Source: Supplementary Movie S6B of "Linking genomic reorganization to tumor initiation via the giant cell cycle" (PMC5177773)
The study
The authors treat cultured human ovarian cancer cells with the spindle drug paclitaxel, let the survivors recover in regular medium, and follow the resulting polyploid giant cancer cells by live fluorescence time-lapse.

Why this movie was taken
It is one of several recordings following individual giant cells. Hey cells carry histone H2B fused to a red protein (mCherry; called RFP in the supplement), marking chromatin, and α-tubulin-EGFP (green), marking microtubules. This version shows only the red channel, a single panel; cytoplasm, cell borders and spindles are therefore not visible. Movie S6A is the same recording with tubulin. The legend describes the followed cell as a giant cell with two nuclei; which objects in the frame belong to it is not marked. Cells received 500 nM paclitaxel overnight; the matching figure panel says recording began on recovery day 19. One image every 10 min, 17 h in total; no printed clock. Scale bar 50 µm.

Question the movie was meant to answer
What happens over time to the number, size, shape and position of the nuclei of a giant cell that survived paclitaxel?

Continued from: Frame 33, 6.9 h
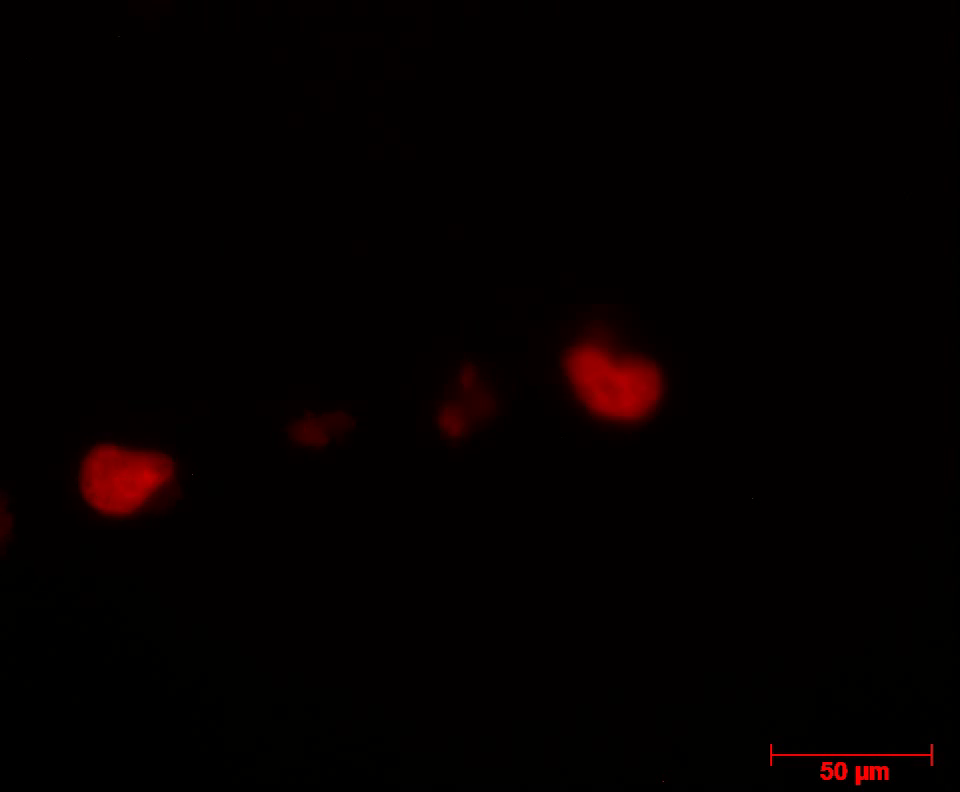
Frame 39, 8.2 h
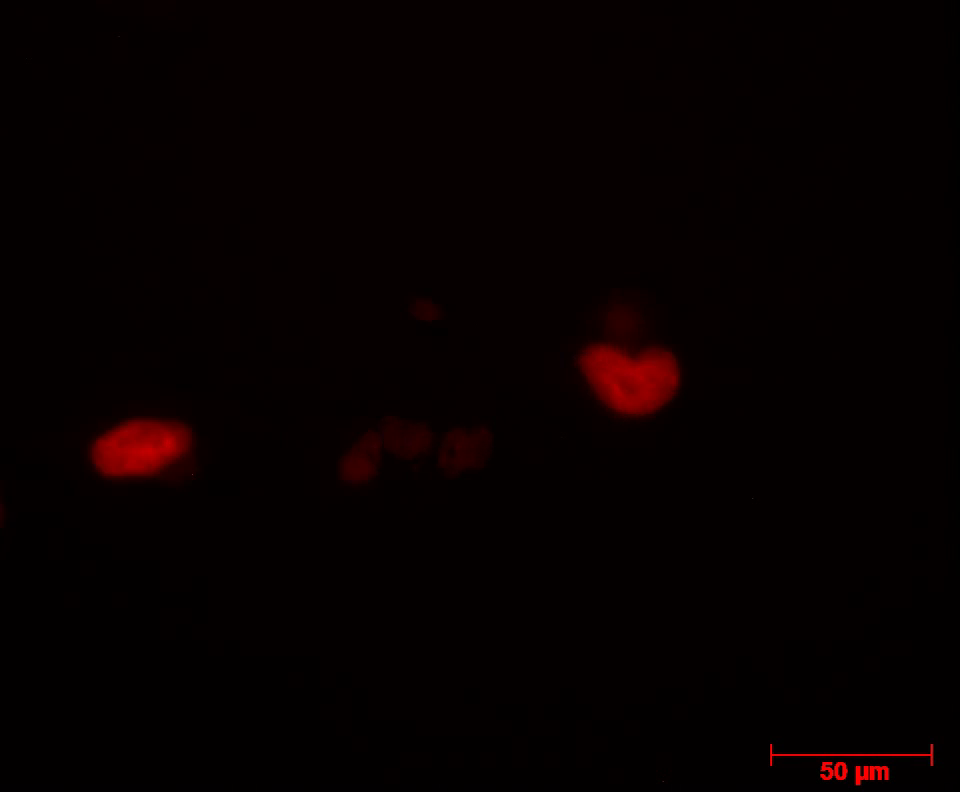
The three chromatin bodies from the rounded small cell spread into separate nuclei while both giants stay whole and in interphase. A compact piece, roughly 9 by 6 µm, leaves first and ends about 40 µm from the other two, with no strand visible between them. In the tubulin version it sits in a tiny, weakly labelled spindle-shaped body of its own, which supports a very small daughter cell.

The remaining pair move apart to about 18 µm and broaden to about 15 µm each, while their peak brightness falls further, to well under half that of the dividing mass. Dim, mottled, spreading chromatin is what daughters decondensing after mitosis should show, and their faint tubulin outlines flatten at the same time. The compact piece covers only about a quarter of the area of either partner, so the chromosomes were probably shared out unequally. The fainter small nucleus reverses course, mostly before 7.5 h, and stops about 16 µm from them.

The distant giant nucleus reabsorbs its blunt lobe into a narrower oval, so that lobe was reversible deformation. The other turns heart-shaped around a persistent notch without fission, and the dim chromatin body facing the notch might be indenting it. The tubulin strand between the two cell halves now runs alongside the small cells as a separate thread.

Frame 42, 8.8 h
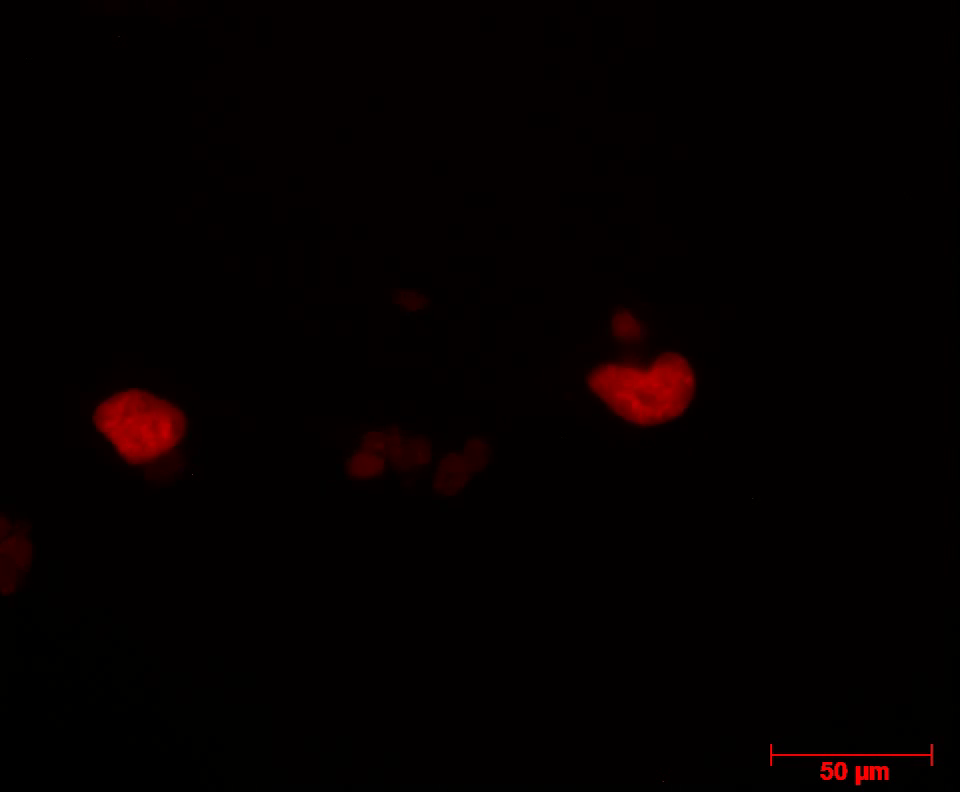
The small nuclei now show themselves to be multilobed, while both giants stay whole and in interphase. By 8.4 h the member of the pair nearer the lobed giant has stretched into two joined lobes, each about 10 µm, and at 8.8 h its partner and the fainter nucleus also look like clusters. A neighbour entering the field has a similarly lobed nucleus. Mis-segregated chromosomes enclosed in several envelopes would explain this, and for the pair it is the expected aftermath of the apparent three-way division. The compact piece drifts about 6 µm further away.

The distant giant nucleus broadens from an oval to a blunt polygon and moves about 7 µm, probably under cytoskeletal pulling. Its dim companion shifts less and is partly uncovered, so overlap contributed to their apparent contact.

The body facing the notch sharpens into a compact piece about 9 µm across, probably having changed height. It lies clear of the notch, with only faint haze between, which weakens direct indentation. Budding is not shown.

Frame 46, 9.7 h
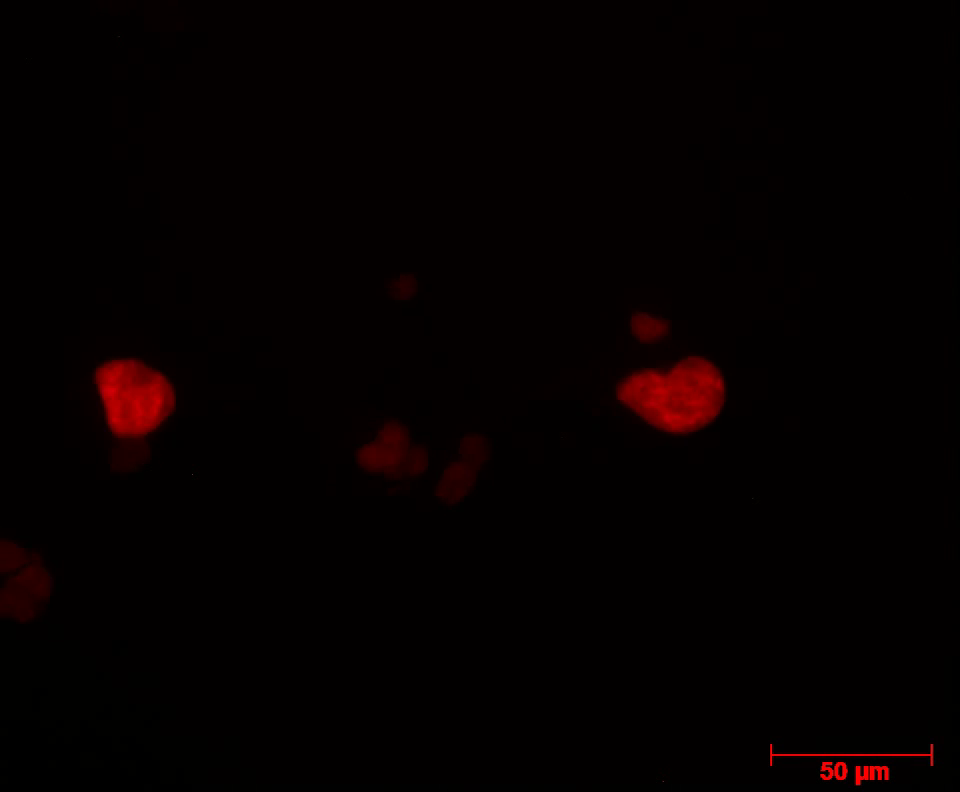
Both giants stay whole and in interphase while being moved and reshaped, so nothing here indicates mitosis, fission or budding. The distant nucleus shifts about 9 µm, mostly after 9.3 h, and narrows from about 28 to 25 µm by 9.7 h, its flank straightening as if under cytoskeletal tension. Its dim companion swings to the trailing end and follows, largely uncovered. That suggests two separate bodies sharing a cell or adjoining cells, rather than a nuclear lobe.

The lobed giant moves about 8 µm the other way, widening the gap between the giants to roughly 167 µm. Its notch becomes shallower, and the compact body facing it travels about 7 µm alongside across a now clear gap. They may share a cytoplasm, though parallel migration would look similar.

Two small lobed nuclei crowd into one cluster, probably by overlap since no fusion is demonstrable; the bilobed one barely moves. The entering neighbour's nucleus shows deep dark clefts, strengthening the case for multilobed or multimicronucleated survivors.

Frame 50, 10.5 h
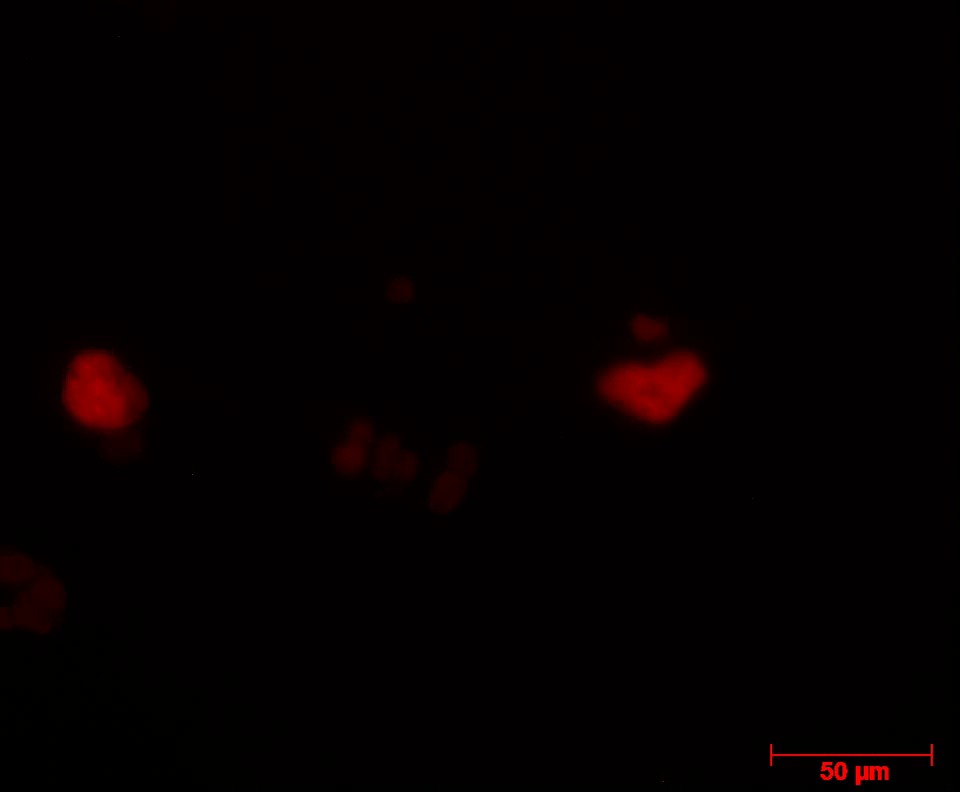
The small nuclei that crowded together at 9.7 h part again, while both giants stay whole, mottled and in interphase. By 10.3 h a dark gap divides the cluster into two bilobed nuclei: one moves about 9 µm away, the other much less, and no strand joins them. They had probably only overlapped, and separate small cells fit best.

The distant giant nucleus rounds out to about 28 µm across by 10.1 h, then jumps roughly 6 µm between 10.1 and 10.3 h while most other nuclei barely move. Its straight flank was therefore reversible, as if cytoskeletal tension had relaxed and then pulled. The dim companion follows only partly, consistent with a loose association.

The lobed giant shifts about 7 µm, mostly at the end, and becomes V-shaped as its notch widens. The compact body facing the notch stays put, which weakens the shared cytoplasm I suggested at 9.7 h. The entering neighbour now shows lobes around a dark centre, a ring-like form that suits failed chromosome segregation.

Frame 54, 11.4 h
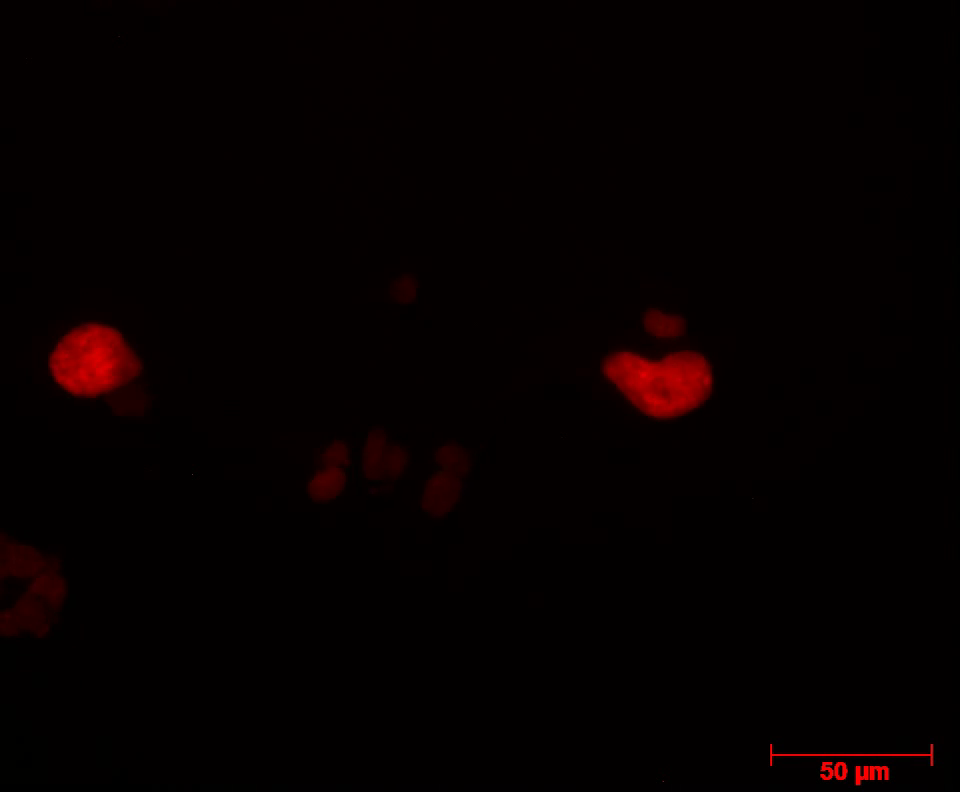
The distant giant nucleus and its dim companion are carried the same way, making firm coupling more plausible again. The giant nucleus moves about 10 µm, with its largest steps, about 4 µm each, before 11.0 h. The companion travels about 13 µm overall, catching up against the flank. The lobed giant shifts only about 2 µm, so stage drift cannot explain this. My 10.5 h "loose association" was therefore too strong: the pair lags and catches up, as two bodies in one cytoplasm might. The giant nucleus becomes teardrop-shaped, its blunt point trailing beside the companion. In the tubulin version its cell half is drawn into a long tail on the same side, pointing back along the old strand, so drag on an anchored tail is a likely cause.

After defocus at 11.0 h, both giants show mottled interphase chromatin. The lobed one has two rounder lobes around a persistent notch, without fission; the body facing it shifts about 5 µm alongside, probably independently.

One small bilobed nucleus moves about 11 µm from its neighbour, its lobes still touching, which suits a migrating cell with a misshapen nucleus.

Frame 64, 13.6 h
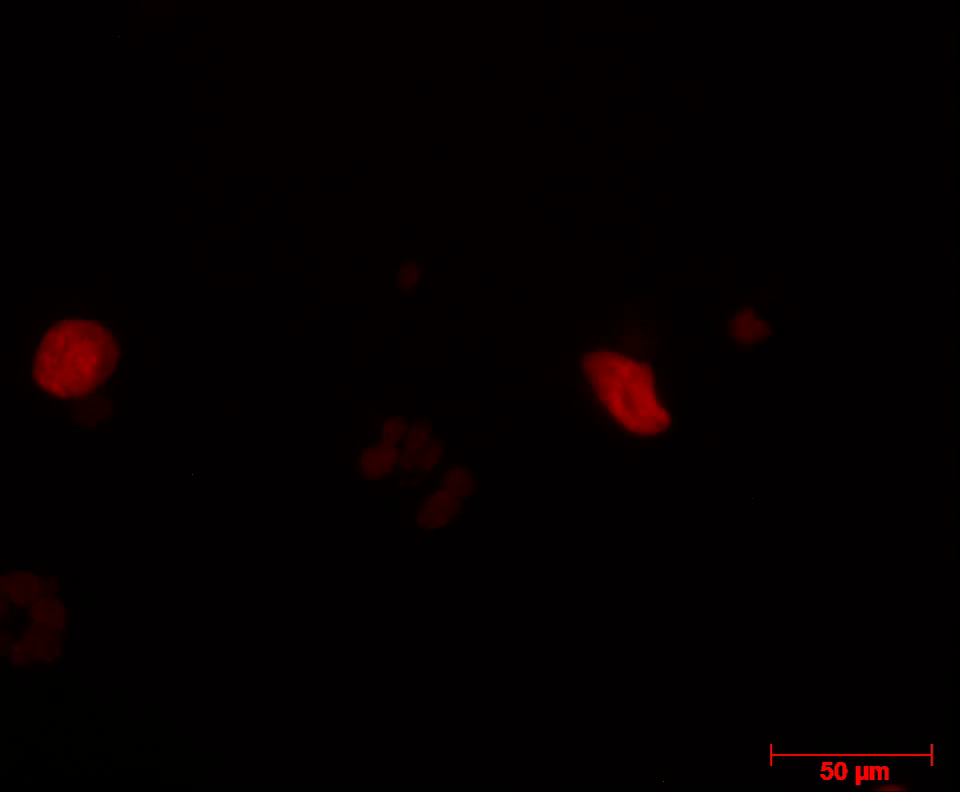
The giant cell's two halves lose their visible connection while the lobed nucleus is remodelled without dividing. In the tubulin version the strand has become discontinuous, and by 13.1 h the distant half's process ends freely short of the small cells, with the other half's process reaching toward them from the far side. This fits the cell splitting between intact nuclei without mitosis, though the break itself is hidden where the strand passes the small cells.

The lobed nucleus stays within about 5 µm until 13.1 h while its notch flattens, giving a pear shape; by 13.6 h it moves about 7 µm and narrows from roughly 21 to 14 µm, becoming a curved band. Cytoskeletal pulling or squeezing is likely, though a turn onto its edge would look similar. Chromatin stays mottled, with no sign of mitosis, so its two lobes look like reversible bends in one nucleus rather than an early stage of fission.

The compact body beside the notch travels about 26 µm away, fastest between 12.1 and 12.9 h, with no visible strand. Tubulin outlines a small cell around it, so it migrates independently.

The distant giant narrows at 11.8 h and rounds out again by 12.5 h, moving back and forth; its dim companion stays alongside, still suggesting coupling. Two small multilobed nuclei crowd together again, mostly after 12.5 h, with no demonstrable fusion.

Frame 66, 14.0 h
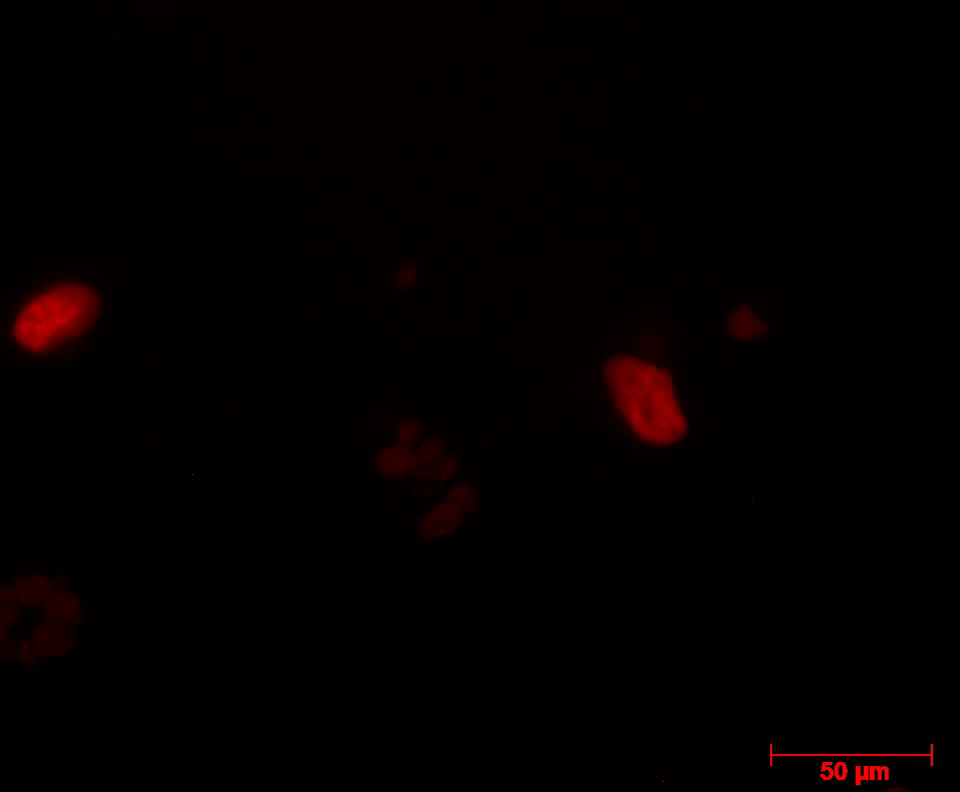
The distant giant nucleus is carried quickly away from the lobed one and narrows as it goes, but stays whole and in interphase. It travels about 14 µm in 20 min, in two similar steps, while its outline changes from nearly round (about 27 by 25 µm) to an oval of roughly 29 by 18 µm. H2B-mCherry brightens as the projected area shrinks, with total signal unchanged within about 2%, while the chromatin stays mottled and smooth-edged. That suits the same DNA stacked deeper, as when a flattened nucleus is squeezed or rolls onto its edge, better than mitotic condensation.

The dim companion keeps pace at first, about 9 µm by 13.8 h, which again supports coupling. It then cannot be distinguished, probably hidden by the giant nucleus or defocused; fusion is not shown.

The lobed giant moves about 6 µm the other way, mostly after 13.8 h, and regains some width, so its band shape was reversible. The gap between giants reaches about 185 µm, and the tubulin version now shows no strand joining them. The distant half therefore seems to have been released and to be migrating as its own cell.

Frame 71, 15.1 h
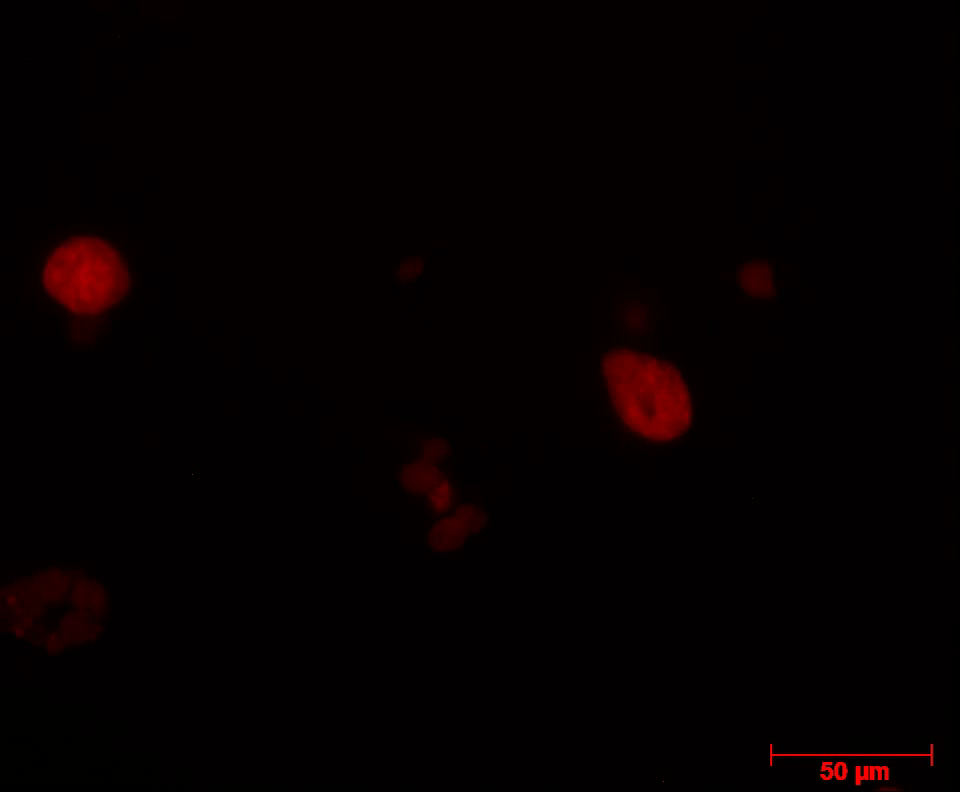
The distant giant nucleus reverses its squeezed shape while staying in interphase. By 14.6 h it is nearly round, and by 15.1 h about 27 by 25 µm, dimmer as it broadens with mottled chromatin throughout. That fits the same DNA spread over a larger area and supports reading the 14.0 h narrowing as squeezing or rolling, not condensation. It drifts about 16 µm, slowing near the end. Its dim companion reappears at the trailing edge by 14.8 h, so it had been hidden or out of focus, not fused, and coupling remains likely.

The lobed giant barely moves but fills out from about 17 to 22 µm wide. Its notch nearly closes. The dark spot inside was already present while the notch was open, so it is more likely a nucleolus than a gap trapped by closing lobes; no fission occurs.

In the small cluster, one pale two-lobed nucleus gives way within about 20 min to one brighter body, about 9 by 6 µm, from 14.4 h. In the tubulin version the pale, spread cell becomes a small, bright ball at the same moment. Contraction of the whole cell with its chromatin fits early death or mitotic rounding better than lobes merely stacking. A neighbouring bilobed nucleus lies in a well-spread, spindle-shaped cell, clearly a separate living cell.

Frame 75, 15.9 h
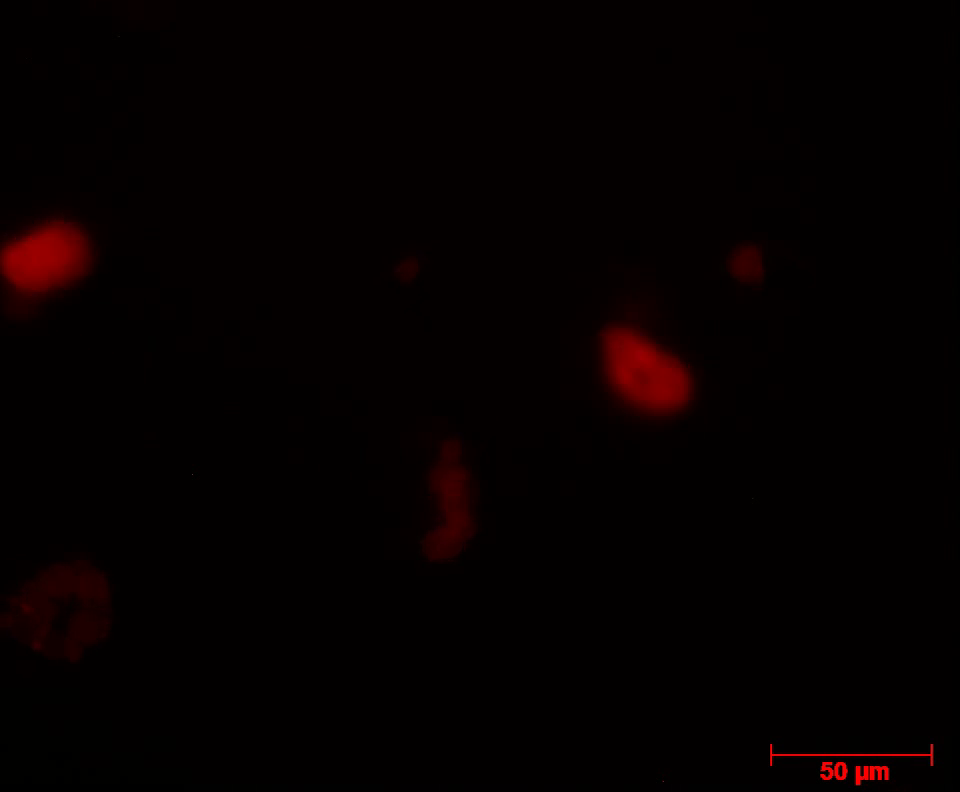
The distant giant nucleus is again carried away and narrowed, repeating the 14.0 h episode, so squeezing or rolling during movement now looks like a recurring behaviour. It moves about 14 µm, pausing between 15.3 and 15.5 h, and by 15.7 h narrows to roughly 29 by 19 µm, brighter but still mottled, as expected for unchanged DNA stacked deeper. The dim companion keeps pace and swings from behind toward the leading end, which strengthens coupling. By 15.9 h the giant nuclei are blurred, so lost mottling there is defocus, not condensation.

The lobed giant stays whole and moves about 8 µm, mostly after 15.5 h. The giants now sit roughly 190 µm apart with no tubulin strand between them, as expected of two cells migrating apart.

The small multilobed nuclei draw into a continuous-looking column about 38 µm long, as the separate bilobed one closes the gap. The brighter body seems to blend in by 15.5 h, but it still stands above its neighbours and the tubulin-bright spot persists against the spindle-shaped cell. The compaction at 15.1 h was therefore lasting, and the blending is mostly blur and overlap. Contact could mimic joining, and fusion is not shown.

